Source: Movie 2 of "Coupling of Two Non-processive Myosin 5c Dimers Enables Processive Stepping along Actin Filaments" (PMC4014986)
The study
The authors measure the ATPase kinetics of human myosin 5c (Myo5c) fragments made in Sf9 insect cells, and use DNA scaffolds to test how linking two double-headed Myo5c-HMM dimers, at set distances, affects their behaviour on actin filaments. This is a purified-protein assay; no cells are filmed.

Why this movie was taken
It is part of the TIRF motility assays of scaffolded dimers at 1 mM ATP. Text order indicates the 36-nm scaffold (Myo5c-HMM-dDNA36); the movie's own caption does not say so. Each complex has two dimers on double-stranded DNA with one Cy3 dye at a 5′ end, so a red spot reports a labelled scaffold, not an individual head. Actin (rabbit skeletal muscle) was labelled with Alexa Fluor 488-phalloidin, but the frames shown have only a red signal, with no visible filament. Single panel, 300 frames, 46 × 124 pixels; no clock or scale bar, and frame interval not stated for this movie.

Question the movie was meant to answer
How do complexes of two Myo5c dimers, held at this spacing, behave on actin filaments at 1 mM ATP?

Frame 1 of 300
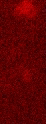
The system is a pair of human Myo5c motors working as a team on actin. Each HMM dimer has two heads that bind actin, release phosphate and ADP as their lever arms swing, then let go when ATP binds. In other work, Myo5c, which associates with secretory granules in glandular epithelia, spends less of its cycle strongly bound than Myo5a does. A lone dimer therefore tends to lose both heads from the track after few steps, if it steps at all. The DNA scaffold tests whether a second dimer can hold the complex on while the first is detached, much as several motors would on one granule. The probable 36-nm spacing matches actin's helical pseudo-repeat, so both dimers could find similarly oriented sites. At 1 mM ATP, nucleotide binding should be fast, so ATP should not limit detachment.

At this moment Cy3 reports one strong, broad source at one end of the field and a much weaker one farther along. A Cy3 signal that stands out from background suggests scaffolds held near the surface, probably on an unseen filament. The strong source may contain several scaffolds, whereas the weak one may be a single complex. One frame cannot separate stepping motors from stuck ones, or show actin's polarity.

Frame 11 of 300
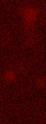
Scaffolded Myo5c complexes are exchanging at the surface, and some may be moving along actin, but no single run can be followed yet. The strong Cy3 source weakens and stretches, and by now its brightest part lies slightly farther into the field. Whole-field brightness fluctuates, but the source is weaker even when background is high, so some signal has probably been lost or redistributed. A cluster losing members to stepping, detachment or photobleaching would all fit.

Beyond it, Cy3 signal appears by frame 3, strengthens around frame 6, then fades without steady advance. This could be scaffolds leaving the cluster along an unseen filament, or brief binding from solution. The original weak complex fades after frame 8, through detachment or bleaching. Meanwhile a new complex appears to one side by frame 8 and stays put, and a fainter one holds on the other side. Their abrupt arrival suggests landing from solution, and staying put means bound but not visibly stepping, perhaps stuck to the glass.

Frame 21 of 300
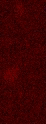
Most scaffolded Myo5c complexes are still staying only briefly, while one holds its place. The strong Cy3 source has gone in stages rather than at once: it lost about half its signal between frames 5 and 9, a weak remainder flickers near the field's end through 15, and by 16 little is left. Stepwise shrinkage fits a cluster losing scaffolds one after another, or its dyes bleaching in turn, better than a whole aggregate letting go.

Another complex appears partway along by frame 18 and is gone by 19, which suggests a short binding event. The faint complex opposite the stationary one is also lost by frame 18.

The stationary complex persists throughout, so it is strongly bound or stuck to the glass. By frame 16 a second Cy3 signal lies beside it, and by frames 19 to 21 the two look like one elongated patch. This could be a complex stepping toward it along an unseen filament, but separate landings fit equally well. Sustained stepping by a two-dimer team is still not established.

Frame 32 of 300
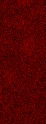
The longest-held Myo5c complex has now lost its place, so even this attachment was temporary. It keeps nearly full Cy3 signal to frame 24 and loses most of it in a single frame, at 25, with no advance beforehand. A one-step loss fits a single complex letting go, or its one dye bleaching, better than stepping away. If it detached, the second dimer did not hold it on indefinitely, but Cy3 alone cannot tell release from bleaching. The weaker neighbouring signal disappears at the same time.

At frame 28 no complex stands out. One appears by frame 29 to 30 partway along the field, is not distinct at 31, and at 32 a more diffuse signal lies more than a spot width farther toward the end where the strong source began. This could be one complex moving along an unseen filament, or one leaving as another lands. The missing frame and the raised background at 32 leave the identity uncertain, so processive stepping remains unproven.

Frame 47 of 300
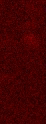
A scaffolded Myo5c complex now makes the first candidate run that can be followed over many frames, along what is probably an actin track. The Cy3 signal of frame 32 moves toward the end where the strong source began, gradually from 33 to 38, covering about one and a half spot widths; counted from the arrival at 30 it is about three. This fits two dimers sharing the hold on actin, one keeping the scaffold attached while the other rebinds. Near the end a second signal is present at 36 and 38 alongside the first, so the signal left there at 39 need not be the runner.

The same stretch is then used again: from frame 42 to 45 another complex shifts about one spot width the same way, while a separate signal arrives at the very end by 44. At 47 a compact signal marks a new arrival back in the stretch.

Off this line, Cy3 returns to the place of the earlier long-held complex from about frame 33 to 38, and is no longer distinct at 39. It bound there without visible stepping, then detached or bleached. Two occupations of one place suggest a preferred binding site, on actin or on the glass.

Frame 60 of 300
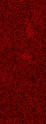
Two scaffolded Myo5c complexes now step in turn along the probable actin track. Between frames 48 and 52 the Cy3 signal in the stretch shifts about one spot width toward the end where the strong source began, as if its two dimers were alternating their hold on actin; by 53 it has left or bleached. Cy3 at that end from frame 51 belongs to another complex, since both are present together.

The next candidate goes farther. A complex lands deeper in the field at 53, lies nearly still to 55, then advances at 56, 57, 59 and 60, entering the original stretch after roughly two and a half spot widths. The elongated signal at 60 is therefore probably this runner rather than a fresh landing. No signal is distinct at 58, so a change of identity is possible.

A second complex sits to one side and behind at 55 and 56, beside the first rather than a displaced version of it. Cy3 back near the deeper site at 60 marks another arrival. Repeated use of one line, in one direction, is what motors on a fixed actin filament should give.

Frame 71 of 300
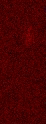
A scaffolded Myo5c complex now makes a slow, steady candidate run. Between frames 65 and 71 its Cy3 signal advances almost every frame toward the end where the strong source began, covering roughly its own width, at about half the pace of the run just before it. That earlier runner continues through frames 60 to 62, is lost by 63 or 64, and moves the same way. Steady one-way progress fits two dimers taking turns to hold actin better than separate random landings. If these are runs, the barbed end probably lies that way, since class 5 myosins in other work walk toward it.

One gap remains: Cy3 surges at frame 67, well above the raised background, and falls over the next two frames while the position keeps advancing smoothly. With one dye per scaffold, a second complex may have briefly joined, or the scaffold may have dipped closer to the glass, so a change of identity is possible.

The complex that appeared deeper at frame 60 is seen again at 61 and is no longer distinct at 62, so it cannot be linked securely to this run.

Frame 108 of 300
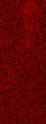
Scaffolded Myo5c complexes keep binding along one line and moving the same way, which strengthens the case for an actin track. The runner from frame 71 probably continues: its Cy3 dims at 74, then a signal lies farther along at 76 and 78 and advances to 79 and 80, in line with its earlier pace, before it is lost by 81. That would be more than two spot widths since 65. The bright, elongated signal at 77 is this complex plus a second one about a spot width ahead, seen separately at 76 and gone by 78, so the sudden brightening was a neighbour rather than a fast run.

Another complex makes a short candidate run from frame 96 to 99, a little over one spot width toward the same end, while a different signal appears behind it at 99. Cy3 also marks the end at 89 to 92. By 108 it lies near the end and back in the stretch, in a diffuse band above raised background: two or more complexes on one filament would fit, as would one moving during exposure.

Off this line, a complex deep in the field is held for only two frames, at 76 and 77, while one near the opposite side stays from 79 to about 84 without stepping. These look like attachments without motility.

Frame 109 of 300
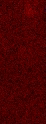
One scaffolded Myo5c complex is probably holding on near the end where the strong source began, while whatever gave signal in the original stretch has left. The Cy3 there stays in nearly the same place and looks more compact, even though background drops across the field, so it is better supported as a bound complex than it was at frame 108. It shows no clear step, but one frame is too short to call it stalled.

The rest of the diffuse band is lost within this single frame. A complex letting go or bleaching would fit, although part of the band may have been raised background. My earlier alternative, one complex stepping along the band during an exposure, now looks unlikely: it would have to move many times faster than the frame 65 to 71 candidate. A loosely held or unbound scaffold drifting near the glass remains possible.

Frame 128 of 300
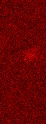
Scaffolded Myo5c complexes bind one after another at separate sites here, with attachment clearer than stepping. The complex near the end where the strong source began did not hold there: it is no longer distinct as a compact spot at frame 110. Weak Cy3 appears a little over a spot width deeper at 111 to 113 and is lost by 114. Another complex then stays at one site farther in, from about 115 to 121, brightening and dimming but not advancing, and is barely distinct at 122. A third is seen deeper still at 125 to 127, and is much stronger there at 128, beyond what the raised background explains.

Each site is occupied without steady drift, and signal is lost between them, so these are probably successive landings rather than one complex moving backward. That matters because myosin 5c should walk only toward a filament's barbed end, and every gradual shift followed so far went the other way. A complex held for about seven frames without stepping may have one dimer bound in an unproductive way, or the pair straining against each other, but the movie does not show which.

The jump in Cy3 at 128 probably marks a new or additional arrival.

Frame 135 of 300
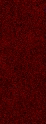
The scaffolded Myo5c complexes are again landing and leaving within a few frames, and none makes a convincing run. The complex that was strong at frame 128 is almost entirely lost by 129, more than the drop in background explains, so it was probably a brief arrival.

Faint Cy3 at 130 and 131 lies toward one side of the field, but the positions are too far apart per frame for stepping. Loose drift near the glass or separate landings fit better.

On that side a compact complex is clearly bound at 132 and 133. It dims at 134 and is gone by 135. It lies within about a third of a spot width of the place held by the long-lived complex early in the movie, and occupied again later, so this is at least the third arrival at one preferred binding site. One dye should bleach in a single step, so the two-stage loss could mean two scaffolds leaving in turn, or one releasing partway through an exposure. If it was on actin, its two dimers did not hold it for long.

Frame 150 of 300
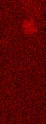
Scaffolded Myo5c complexes are again sharing one line, which fits an actin track, and at least one is probably stepping. At frames 142 to 144 two complexes lie on the track, about two spot widths apart. At 145 the Cy3 is a single elongated patch between them, with nothing left at the rear site, and at 146 it is one compact spot. The rear complex may have moved up to the front one, but about a spot width in a single frame is faster than the earlier runs, so release of the rear one as another lands also fits.

From frame 146 to 150 the remaining patch shifts about half its width toward the nearer end of the field, a slow pace like the frame 65 to 71 run. Two dimers sharing the hold on actin could do this. However, Cy3 is weak at 147 and strongest at 150, beyond the rise in background. One dye should not brighten this way unless it blinks or moves closer to the glass, so two scaffolds may lie together there.

Earlier, Cy3 marks that end at 137 to 141 and has faded by 143. A weak off-line complex at 139 to 141 lies near the repeatedly used side site and is lost by 143. These look like brief attachments.

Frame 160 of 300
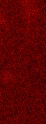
One scaffolded Myo5c complex now gives one of the cleanest candidate runs so far. It appears by frame 153 and moves toward the same end as the earlier runs in every frame to 158, covering nearly two spot widths at a fairly even rate, about a third of a width per frame. This fits two dimers sharing the hold on actin, each probably keeping the scaffold attached while the other rebinds. Another complex at the side holds its place throughout, and one deep in the field does so until it is lost by 158, so image drift cannot explain the shift. Separate landings in such regular order are unlikely, though not excluded.

The runner is not the frame 150 complex, which is gone by 152; the new Cy3 signal begins behind it. At 159 and 160 a weaker, more diffuse signal lies still farther ahead, so the run probably continues to more than two spot widths while the runner loosens its hold or dims.

The side complex arrives at about 152, at the repeatedly used side site, and persists faintly at 160, bound without stepping. The repeated direction supports a barbed end lying that way.

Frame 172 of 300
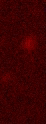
One scaffolded Myo5c complex is bound unusually long while others come and go on the probable actin track. The side complex holds its place from frame 160 to 172, dimming at 166 as the whole field darkens, then recovering. Held at one site for about 20 frames, it is tightly bound or stuck to the glass. Stepping motors should release and advance at 1 mM ATP, so this is attachment without visible motility.

The frame 160 runner has probably left: its streak is lost by 162, and the diffuse Cy3 near there at 164, under raised background, is gone by 166.

Two complexes then occupy the track. A rear one appears at 168 well back and toward one side, and by 171 has moved roughly one spot width along an oblique part of the line, closing on a front one that arrives at 169 and stays nearly still. This suggests the filament bends here, with the rear complex stepping round the bend. At 172 only one signal remains, at the front site and much brighter. The rear scaffold may have caught up with it, but the final gap is wide for one frame, so release of the rear complex and a new landing in front fit too.

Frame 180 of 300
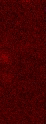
One scaffolded Myo5c complex now gives a long, fast candidate run. The strong complex of frame 172 barely moves by 173; Cy3 then lies progressively farther along the probable actin track in every frame from 174 to 179. That is nearly three spot widths in the same direction as the frame 153 to 158 run, and somewhat faster, at close to half a width per frame. Two dimers sharing the hold on actin fits well, and supports the barbed end lying that way. However, Cy3 drops sharply after 173. If two scaffolds had lain together at 172, one may have left, or a dimmer complex may have replaced the first.

By 180 the runner is lost. Signal at the field's end is probably not this complex, because it was already there at 179, when the runner was still distinct behind it.

The side complex remains in place, so drift does not explain the run. Another lands near it by 180. Cy3 is back near the run's start by 178, while the runner is well ahead, which shows that a new complex has bound there.

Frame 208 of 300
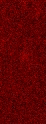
A scaffolded Myo5c complex makes another candidate run here, this time round a bend in the probable actin track. It is first seen at frames 183 and 184, well back and toward the side, is not distinct at 185, then advances each frame from 186 to 190, covering nearly two spot widths along a curved path before holding in place at 190 and 191. It moves sideways and then along the line of the earlier runs, as a motor should if one curved filament carries both segments. The strong signal partway along the field at 189 is this runner. Farther ahead, another complex shifts toward the field's end from 190 to 192. Both are lost soon after, by release or bleaching.

Of the two neighbouring complexes at the side, one is gone by frame 185. The other stays in place to 191 and is gone at 192. That is about 40 frames at one site since 152, so even this tight binding, to actin or glass, was not permanent.

From 193 to 206 few complexes are bound, mostly near the field's end. Faint Cy3 off to one side there is present throughout the movie at one place, so it is probably a fluorescent spot on the glass rather than a motor. From 207 to 209 a complex lands at the bend with little net advance.

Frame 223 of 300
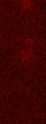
Scaffolded Myo5c complexes are again occupying several places along the probable actin track, with two candidate runs. Three Cy3 signals are present at frame 213. The deepest, at one place from 211 to 214, is gone by 215, and the middle one lasts a single frame, so both fit brief attachments ending in release or bleaching.

The third creeps toward the field's end from about 212 to 217, is faint at 218 and 219, and lies farther on at 220 and 221. It covers about one and a half spot widths at the slowest pace of any run so far, which two dimers sharing the hold on actin could produce. Its dimness at 218 and 219 leaves a change of identity possible.

A strong complex appears to one side at 220. By 222 and 223 it has moved mainly sideways, along the same bend that the frame 186 to 190 runner followed, so stepping along a curved filament explains the displacement better than a random jump. At 222 a new signal appears ahead of it, back in the straight stretch. Cy3 at the very end from 220 is a separate complex, since the slow runner is still visible behind it.

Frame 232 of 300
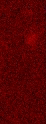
Two scaffolded Myo5c complexes appear to hold their sites for several frames here, with attachment clearer than stepping. One stays at the field's end from frame 223, with Cy3 strongest at 226, weakens at 229 and 230, and is gone by 231. It was there for about ten frames in all, then detached, bleached or left across the field's edge.

Of the pair farther back, the rear complex, last of the run round the bend, is lost by 225. A signal at the forward site is barely distinct at 225, clear at 226 and keeps roughly the same position through 231, weakening when the background falls. This could be one complex bound without visible stepping, or repeated binding at one site; other complexes have paused or landed in this part of the track before.

At 232 Cy3 is much stronger there, with at most a small shift toward the field's end. A brightness jump beyond the raised background, with so little advance, fits a new or additional scaffold better than stepping. Faint Cy3 nearer the end probably marks another arrival.

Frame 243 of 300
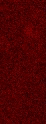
Scaffolded Myo5c complexes arrive in a burst, then mostly let go, leaving one weakly held complex near the probable actin track. The strong complex of frame 232 is weaker and more diffuse by 234, although background stays high, so the brightness jump was probably a brief extra scaffold. At 234 two more complexes appear behind it, the three lying along a slanting line, as expected if they share one oblique filament. The rear two are reduced to one faint signal at 236 and none by 237, which fits short attachments ending in release or bleaching.

Faint Cy3 persists or recurs at the forward site through 239. By 241 it lies most of a spot width closer to the field's end, and at 243 it is clearer there, with no further advance. The direction matches earlier candidate runs, but one jump followed by a hold, in so dim a signal, fits a new landing at least as well as two dimers stepping together.

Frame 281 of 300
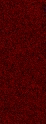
Scaffolded Myo5c complexes make one last short candidate run and are then bound only sparsely. The complex held at 243 lies more than a spot width closer to the field's end at 244, and farther still at 245 and 246, with no distinct signal on the track at 247. The direction matches the earlier runs and the pace is at their upper end, so two dimers may have carried the scaffold there, although the first jump is large enough to be a new landing. The faint Cy3 seen to one side of the end at 249 is the fixed spot present throughout the movie, not this complex.

No complex is distinct on the track at 256 or 262. On the opposite side of it, one stays at a single site from about 266 to 270, bound without stepping, and another appears near there at 273 for one frame. Both look like brief landings.

At 273 a complex is also bound near the end of the track, and its Cy3 shifts gradually out toward the field's edge until about 278. That short shift, the same way as the runs, suggests that motility has not stopped. Fewer bound complexes could reflect chance, or loss or bleaching of labelled scaffolds.

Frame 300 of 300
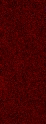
Scaffolded Myo5c complexes are hardly bound along the probable actin track now, and the movie ends without a new run. Between frames 281 and 300 only one distinct landing is seen on it: a complex appears in the usual stretch at 293, is much weaker at 294 and is gone by 295, so the track can still be bound. The whole field brightens around 291 and darkens by 294, which is not binding. At 300 a faint, diffuse signal at one side could be a complex just arriving, but it is too weak and too brief to call bound.

The quiet spell that began after about 246 therefore continues. Bleached Cy3 or fewer intact scaffolds near the surface would explain it as well as motors that have stopped binding, because an unlabelled or bleached complex could still walk unseen.

Across the movie, most complexes attach briefly, but all the gradual shifts that can be followed go the same way along one line. The runs at 153 to 158, 173 to 179 and 186 to 190 are the clearest evidence that two linked dimers can step together for several frames. This movie alone cannot show that linking improves their hold, since no single-dimer control is present.

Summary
Each complex carries two Myo5c dimers on one DNA scaffold. Their heads bind actin, swing their lever arms as products leave, and detach when ATP binds. If one dimer holds on while the other rebinds, the scaffold should stay on actin and advance.

The movie shows brief binding mixed with repeated one-way runs. A strong Cy3 source, probably several scaffolds, shrinks in stages from frame 5 and is gone by 16. Complexes then land again and again along one curved line, probably an unseen actin filament, and all the clear gradual shifts go toward the same end. Candidate runs include frames 33–38, 55–62, 65–80, 96–99, 153–160, 173–179, 186–190 and 212–221. They cover roughly one to three spot widths, at about 0.15 to 0.45 widths per frame. A complex at the side stays put from 152 to 191, which argues against image drift, and others sit still on the track for several frames. Binding becomes sparse after 246, with one brief landing on the track at 293. Release and bleaching cannot be separated at most losses.

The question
The movie answers the question in part. Scaffolded pairs often attach for only a few frames, but some probably step together, one way along a shared track. Chance landings should show no preferred direction, whereas positions along the line advance toward one end far more than they retreat. The clearest runs are 153–158, 173–179 and 186–190; the last follows a bend, as a motor on a curved filament should. If spots are diffraction-limited, these runs of about two to three spot widths would be very roughly 12–20 steps of 36 nm, but this is a guess without a scale bar. Brightness changes, gaps and faint signals leave swapped identities possible in single runs. Lone Myo5c is a low-duty-ratio motor that does not move processively in other work (PMC11008601), so teamwork is a reasonable explanation. Without visible actin, a frame interval or single-dimer and other-spacing controls, the movie cannot give speed or show that linking at 36 nm causes the motility.

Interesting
1. One complex holds its site for about 40 frames, 152 to 191, despite 1 mM ATP, and nearly the same site was occupied at about 8–24, 33–38 and 132–134. It could be a spot where damaged heads bind without cycling, a filament end, or a sticky patch of glass. Confidence is high that the site was reused, low on why. Image actin together with Cy3, remove inactive heads beforehand, and test scaffolds without motors.

2. Run pace varies about threefold, and some complexes stand still on the track, as at 115–121 and 226–231. Two dimers may sometimes step together and sometimes strain against each other, or one dimer may be inactive. Confidence is moderate that pace varies, low on why. Compare runs of scaffolds with one, two or one damaged dimer, tracked faster.

3. Cy3 sometimes brightens abruptly near an occupied site, as at 67, 172 and 232, and complexes close together may merge, as at 145. Scaffolds may queue on one filament or land preferentially beside bound ones, though blinking or movement toward the glass could contribute. Confidence is low. Mix scaffolds carrying two different dyes and compare their coincidence with random landing.

